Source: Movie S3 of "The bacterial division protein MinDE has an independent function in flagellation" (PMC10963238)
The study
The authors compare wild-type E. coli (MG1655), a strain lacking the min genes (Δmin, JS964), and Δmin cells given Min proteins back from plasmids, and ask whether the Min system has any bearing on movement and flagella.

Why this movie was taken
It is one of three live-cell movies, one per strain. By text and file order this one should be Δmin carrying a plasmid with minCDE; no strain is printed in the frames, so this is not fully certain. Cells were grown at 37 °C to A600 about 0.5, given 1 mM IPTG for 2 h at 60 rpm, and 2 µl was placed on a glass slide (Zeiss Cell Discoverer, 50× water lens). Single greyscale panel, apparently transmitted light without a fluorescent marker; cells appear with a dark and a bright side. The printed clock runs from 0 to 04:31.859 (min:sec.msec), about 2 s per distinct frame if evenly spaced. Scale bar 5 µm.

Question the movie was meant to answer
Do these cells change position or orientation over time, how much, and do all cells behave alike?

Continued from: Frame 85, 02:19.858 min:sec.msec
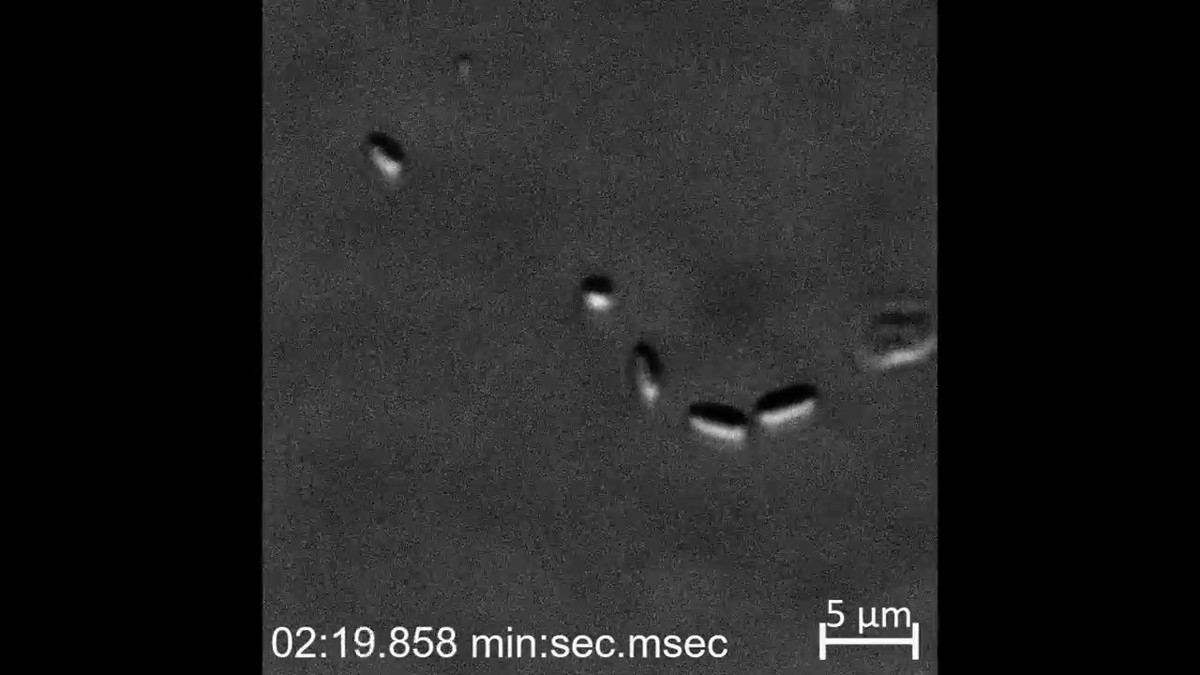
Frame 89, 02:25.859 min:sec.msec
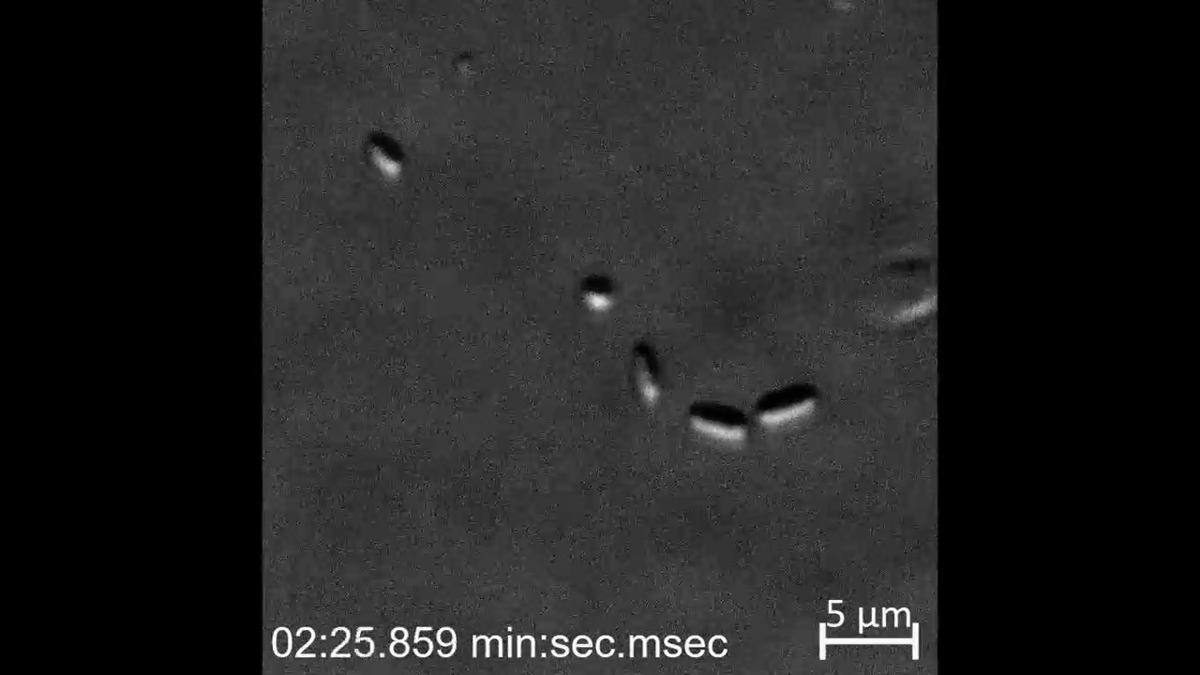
The free cell now moves away from the area where it lingered for about a minute, which weakens the idea that a loose tether was holding it. Its centre shifts roughly 2.5–3 µm in 6 s, in steps of about 0.8–1.3 µm that all carry it sideways, past the level of the end-to-end pair. Part of the rod is cut off by the field edge, so these are estimates. This speed of about 0.5 µm/s is what thermal diffusion can give a small rod in open liquid, and far below a run. A slow push or local flow could also line up three steps.

Its departure from focus was not a steady lift-off: its flanks draw together and sharpen at 142 s, then spread and fade again by 146 s. Depth, and perhaps tilt, therefore fluctuates in both directions, as a random walk would.

The five bound cells stay fixed, so any flow is too weak to dislodge them.

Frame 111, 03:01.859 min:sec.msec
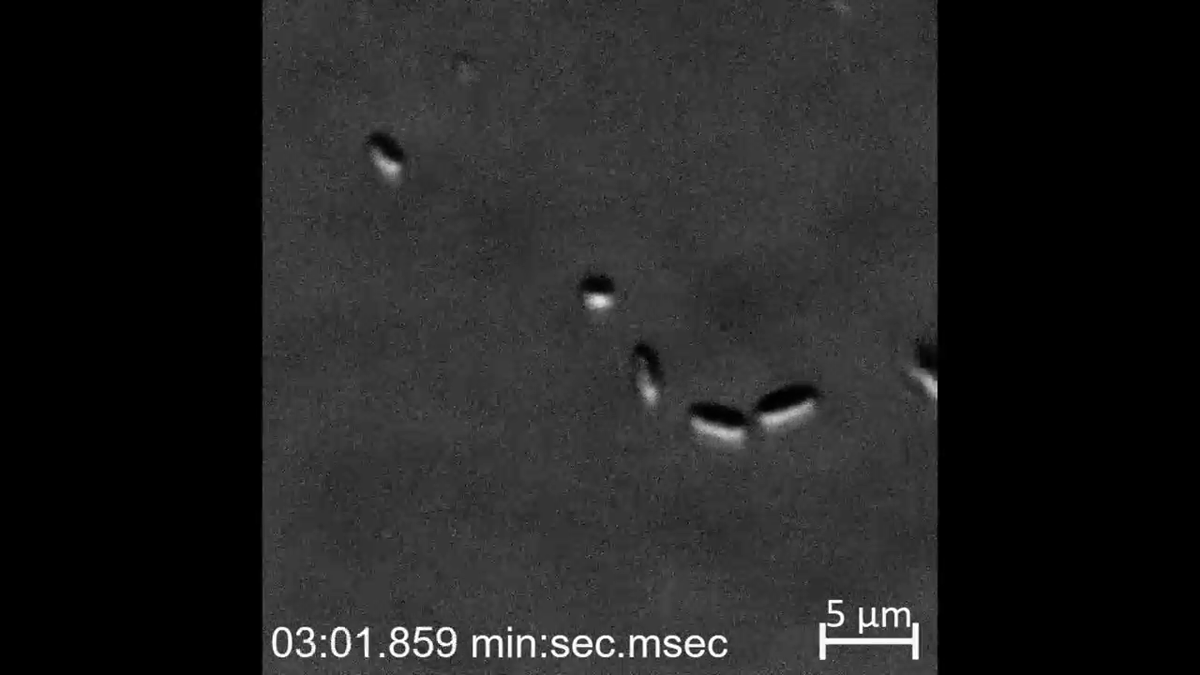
The free cell slips out past the field edge, and a rod reappears at nearly the same place less than 20 s later. It is probably the same bacterium wandering back, though a different cell cannot be excluded. While leaving, the cell also reverses its last excursion: between 146 and 158 s its visible part slides roughly 3.5–4 µm back toward the level of the end-to-end pair, about 0.3 µm/s, while its inner end withdraws. A directed swim would not be expected to double back so promptly, whereas a random walk does.

Its bands spread and fade through 156–160 s, so it is also moving away from focus or tilting, and a trace remains at the edge at 162 s. No rod is visible from 164 to 172 s. A faint glint at the edge at 174–176 s may be its first return; a flank is clear by 180 s. At 182–184 s the rod has crisp flanks, near the bound cells' depth again, within about 1 µm of the level at which it vanished, and its tilt has reversed. Diffusion could easily do this in the gap, but what it did out of view is unknown, so swimming there is not ruled out.

The five bound cells keep their positions and angles throughout, consistent with lasting adhesion.

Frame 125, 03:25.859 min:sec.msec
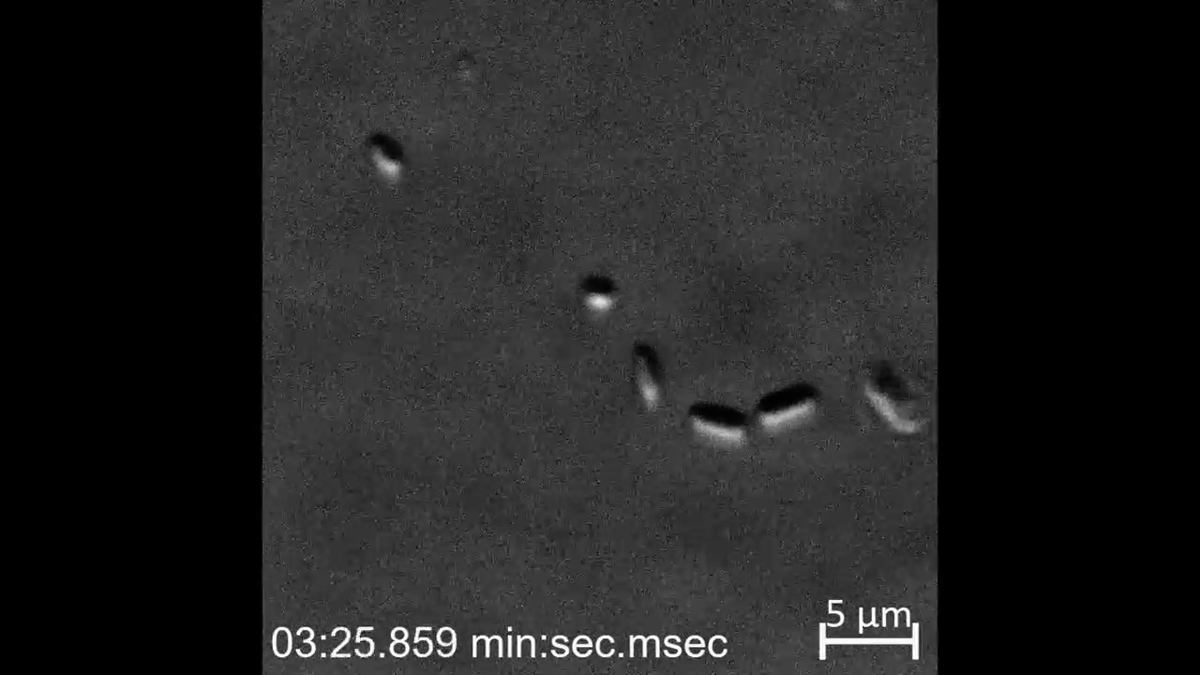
The returning cell, probably the same bacterium as before, wanders back in beside the end-to-end pair, and its behaviour again looks thermal. Its centre moves roughly 2–2.5 µm inward over 24 s, mostly by 194 s. It then shifts mainly sideways to that path: about 1.5 µm one way by 198 s, partly back by 202 s, and about 1.3 µm forward again by 206 s. Sustained swimming would not be expected to double back like this, though weak, intermittent motor activity remains possible.

The axis also reverses. It steepens by about 20°, flattens by 194 s, swings roughly 40° to nearly upright by 198 s, then returns to diagonal by 202 s. The brighter lower end at 198 s suggests that one pole tips toward the focal plane. The rod is crisp at 202 s but blurred again by 206 s, so proximity to the bound cells' depth does not bring capture. The hooked flank at 206 s probably reflects tilt or defocus, not a bent cell.

A gap of about 2.5 µm separates it from the pair, and all five bound cells stay fixed.

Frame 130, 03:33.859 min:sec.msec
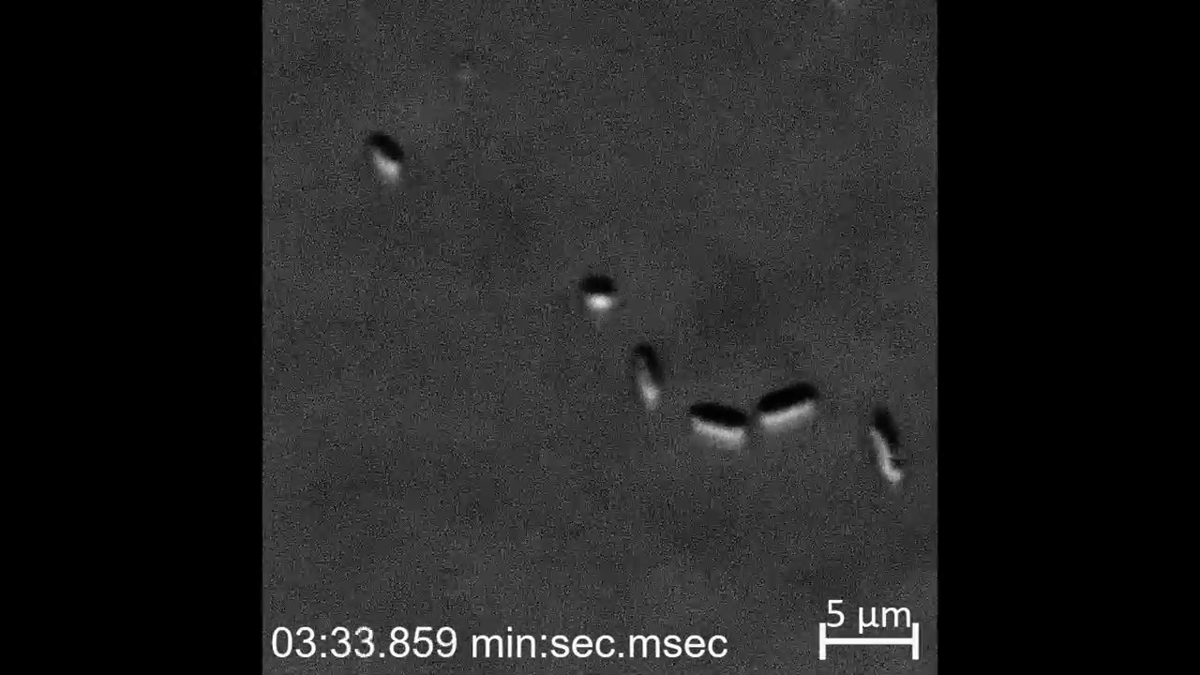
The free cell stays near the bound cells' depth yet keeps drifting, so reaching that plane still does not lead to capture. Its centre shifts about 0.5 µm and then 1.1 µm, almost pauses at 210–212 s, and moves roughly 1.7 µm by 214 s, past the level of the end-to-end pair. Net travel is about 2.5 µm in 8 s. These uneven steps fit diffusion, and even the fastest, about 0.8 µm/s, is far below a run.

Direction adds evidence: a swimmer is pushed along its long axis, but the last step runs roughly 40–45° off it. The step before the pause did follow the axis, though thermal motion is also easier lengthwise, so weak propulsion remains possible. Meanwhile the axis steepens by about 20°, mostly after 210 s, as rotational diffusion could do.

The hooked flank straightens by 208 s, supporting tilt or defocus over a bent cell. The five bound cells stay fixed.

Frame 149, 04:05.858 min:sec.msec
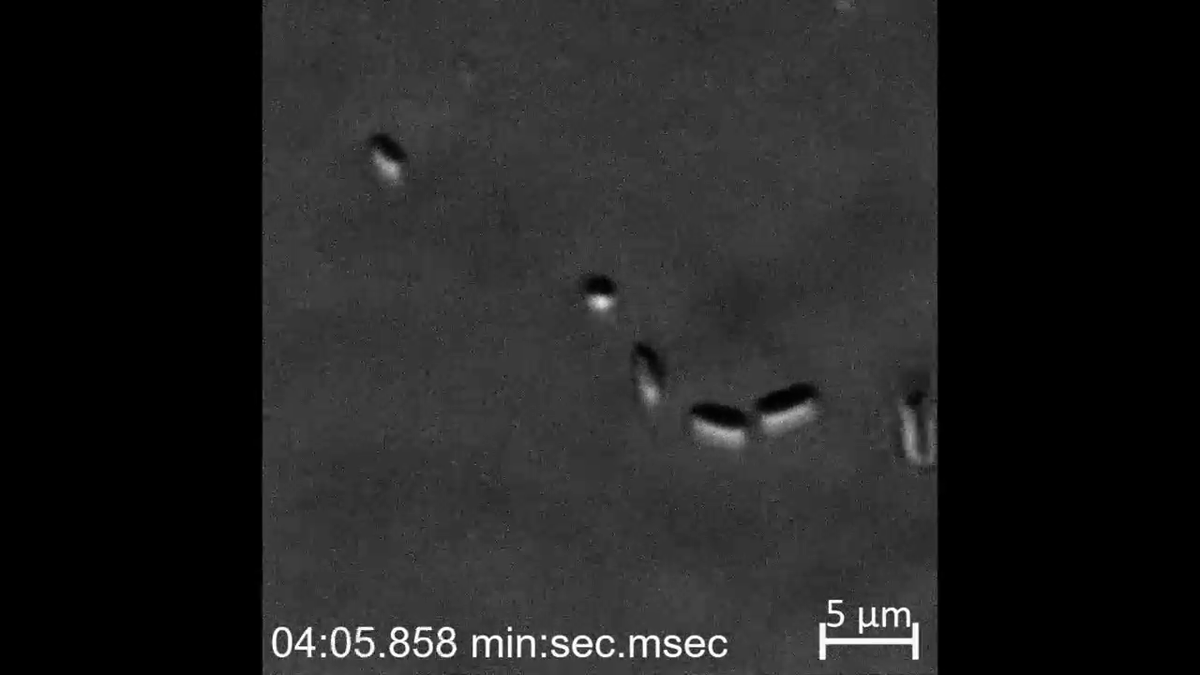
The free cell keeps wandering and rocking, but it covers less ground than open-water diffusion would usually give. Its centre ends only about 2 µm from where it started 32 s ago, beside the field edge, when a rod this size would typically diffuse about 6 µm. It shifts 0.5–1.5 µm between sampled moments, doubles back toward the level of the end-to-end pair between 224 and 236 s, then moves outward about 2 µm by 240 s and barely shifts afterward. That largest step runs mostly across its long axis, which points to thermal motion or local flow more than to flagellar thrust.

The axis stays steep in every sample, rocking within about 30°, which is also modest. Drag from the glass may slow both motions, although a chance path or unsampled turns are possible. The spread flanks at 220 s and later partial sharpening suggest fluctuating depth or tilt, not firm attachment.

The five bound cells stay fixed.

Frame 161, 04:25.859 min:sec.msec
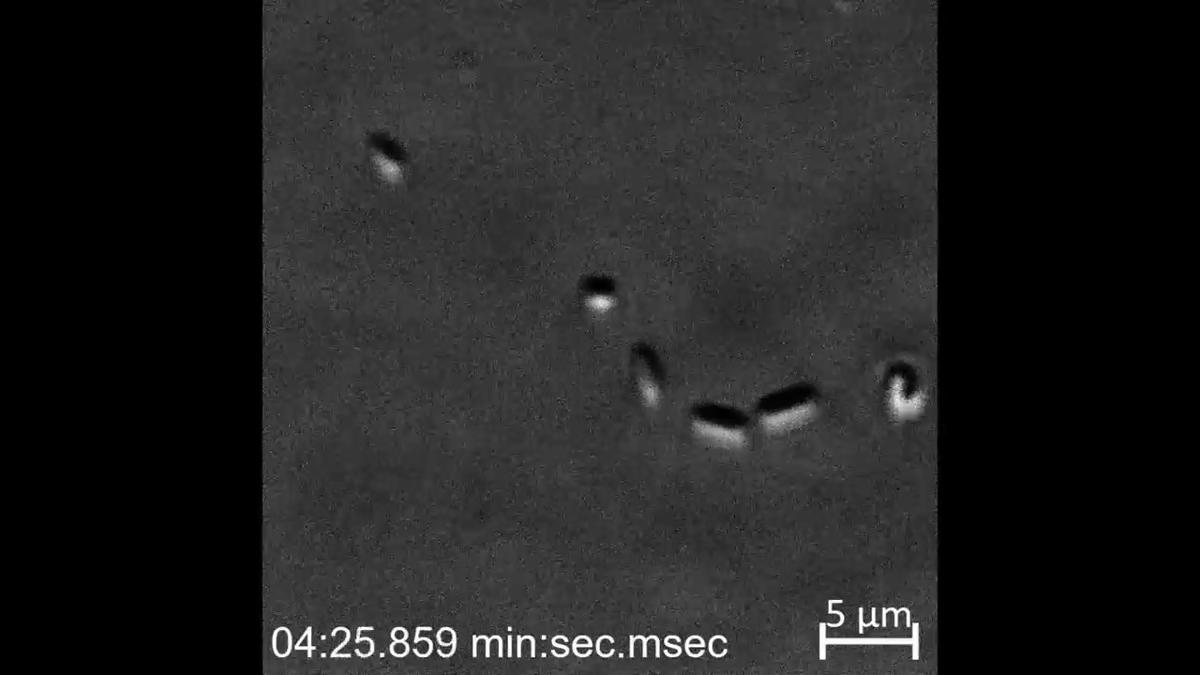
The free cell keeps wandering and turning in depth, and still does not attach. Its centre moves about 2 µm in the first 4 s, past the level of the end-to-end pair. It then drifts across the field edge, leaving only one end in view at 260 s, and comes back by 266 s. Net travel is only about 2 µm in 20 s, again less than the roughly 5 µm typical of open liquid, so wall drag or a chance path remains plausible.

Its axis leans, returns to steep by 252 s, then flattens to a diagonal by 256 s. By 266 s it looks shorter, rounder and higher in contrast, probably because the rod has tipped partly on end; its hooked outline, seen once before and then lost, fits tilt better than a bent body.

This doubling back resembles thermal motion, not runs, though weak motor activity and swimming outside the field cannot be excluded. The five bound cells stay fixed.

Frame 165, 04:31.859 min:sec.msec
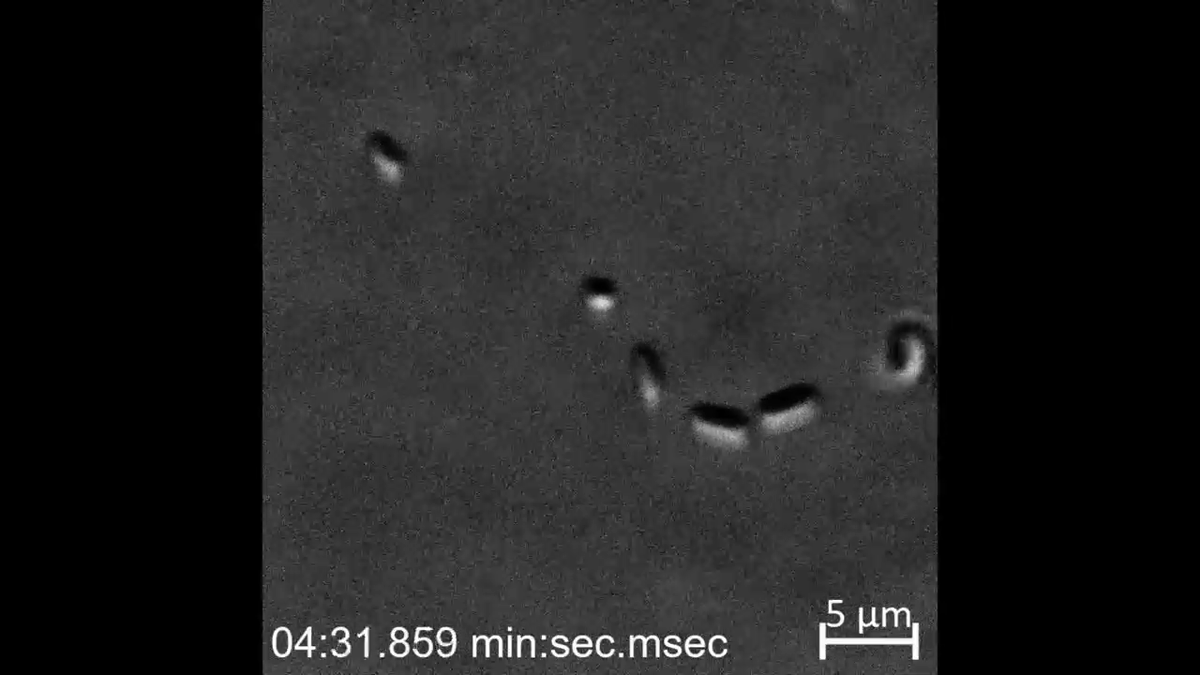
The free cell tips nearly on end and then over again, still unattached. Its outline shrinks to a compact, rounded spot at 268 s, as expected if one pole points toward the viewer. It lengthens again by 270-272 s, with the hook now curving the opposite way. A fixed bend would not vanish and reverse within seconds, so this further supports tilt and defocus. Rotational diffusion could turn a small rod this quickly, though a tumble isn't excluded. Its centre moves roughly 0.7-1.2 µm per step, about 2 µm in 6 s, again typical of diffusion.

Over the whole movie, the five bound cells hold position and angle while one free cell wanders and turns without a recognisable run. The cells therefore don't behave alike, but adhesion probably explains that split, and it masks any motor activity in the bound cells. A fast swimmer could also cross between frames, so this movie alone neither shows nor excludes flagellar motility restored by Min.

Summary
These *E. coli* cells probably carry minCDE back on a plasmid. Min oscillation normally keeps division at midcell, while swimming depends on separate motors that turn flagella; neither system is visible here. The clearly outlined cells are short and show no filaments, as expected if division is well placed, but too few are present to prove rescue.

Five cells keep their positions and angles from 0 to 272 s, probably because they stick to the glass. One free cell wanders in the liquid. It drifts and turns until about 80 s, then lingers near the bound cells' depth until about 122 s, perhaps slowed by the glass. It then fluctuates in depth, makes an excursion to one side, slides back along the field edge and is lost after 162 s. A rod clear at the same place by 180 s is probably the same cell returning; it keeps drifting, rocks, and tips nearly on end at 268 s. Its steps, below 1 µm/s wherever it can be followed, need no more than thermal diffusion and show no recognisable run, though weak propulsion isn't excluded.

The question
The movie partly answers it. Cells do not behave alike: comparing 0, 68, 134, 206 and 272 s, five show no clear change in position or angle beyond a slow shift of 0.1–0.2 µm, broadly shared and probably stage and focus drift. One free cell moves about 0.5–1.5 µm between many frames and turns through tens of degrees, with clear reorientations at 62–68, 112–126, 194–202 and 266–272 s. Its path is unreadable at 14–26 s, and continuity across its absence, around 164–178 s, is assumed.

Whether Min restores motility is not answered. The free cell's motion needs no motors, adhesion would mask motors in the others, and fast swimmers could cross between frames. No strain is printed. Of the paper's other two movies, one shows similar short rods, mostly stuck, with a loose cell at the edge; the other is crowded with long filaments, many of which swing or move, and is probably Δmin. That fits cells with working Min here, but cannot tell wild type from rescue, and the different crowding makes motility hard to compare.

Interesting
1. The free cell moves less than open water should allow. Its two-second steps average about 0.8 µm (root mean square), an effective diffusion of roughly 0.07–0.09 µm²/s, falling to 0.04 while it lingers at 86–120 s; I estimate 0.2–0.3 µm²/s for an unhindered 3 µm rod. Over the movie its visible positions span only about 9 µm, though roughly 15 µm of net travel would be typical. Reduced short steps point to drag near the glass more than to a long tether, which would mainly limit the range. Confidence is moderate for the slowing and low for its cause, because the cell left view and is often blurred. Tracking in three dimensions in a wider field, with killed cells as controls, would test it.

2. The five bound cells do not visibly rock: their outlines jitter by only about 0.01–0.02 µm between frames. This suggests adhesion at several points, perhaps through fimbriae, flagella or the cell surface; multiple reversible tethers are known to confine other bacteria on glass to nanometre-scale vibrations (PMC5491521). I am fairly sure of adhesion, but not of its cause. Passivated glass, flagellar staining, and *fimA* or *fliC* deletions would separate these possibilities.

3. The tiny speck stays at one place and slowly fades to about a third of its starting contrast. The bound cells also lose about a quarter, so focus drift probably contributes. If it is a minicell, polar division may persist despite plasmid Min; it could equally be debris or a cell at another depth. Confidence is very low. Membrane and DNA staining, with minicell counts across many cells, would decide, since minicells lack a nucleoid.

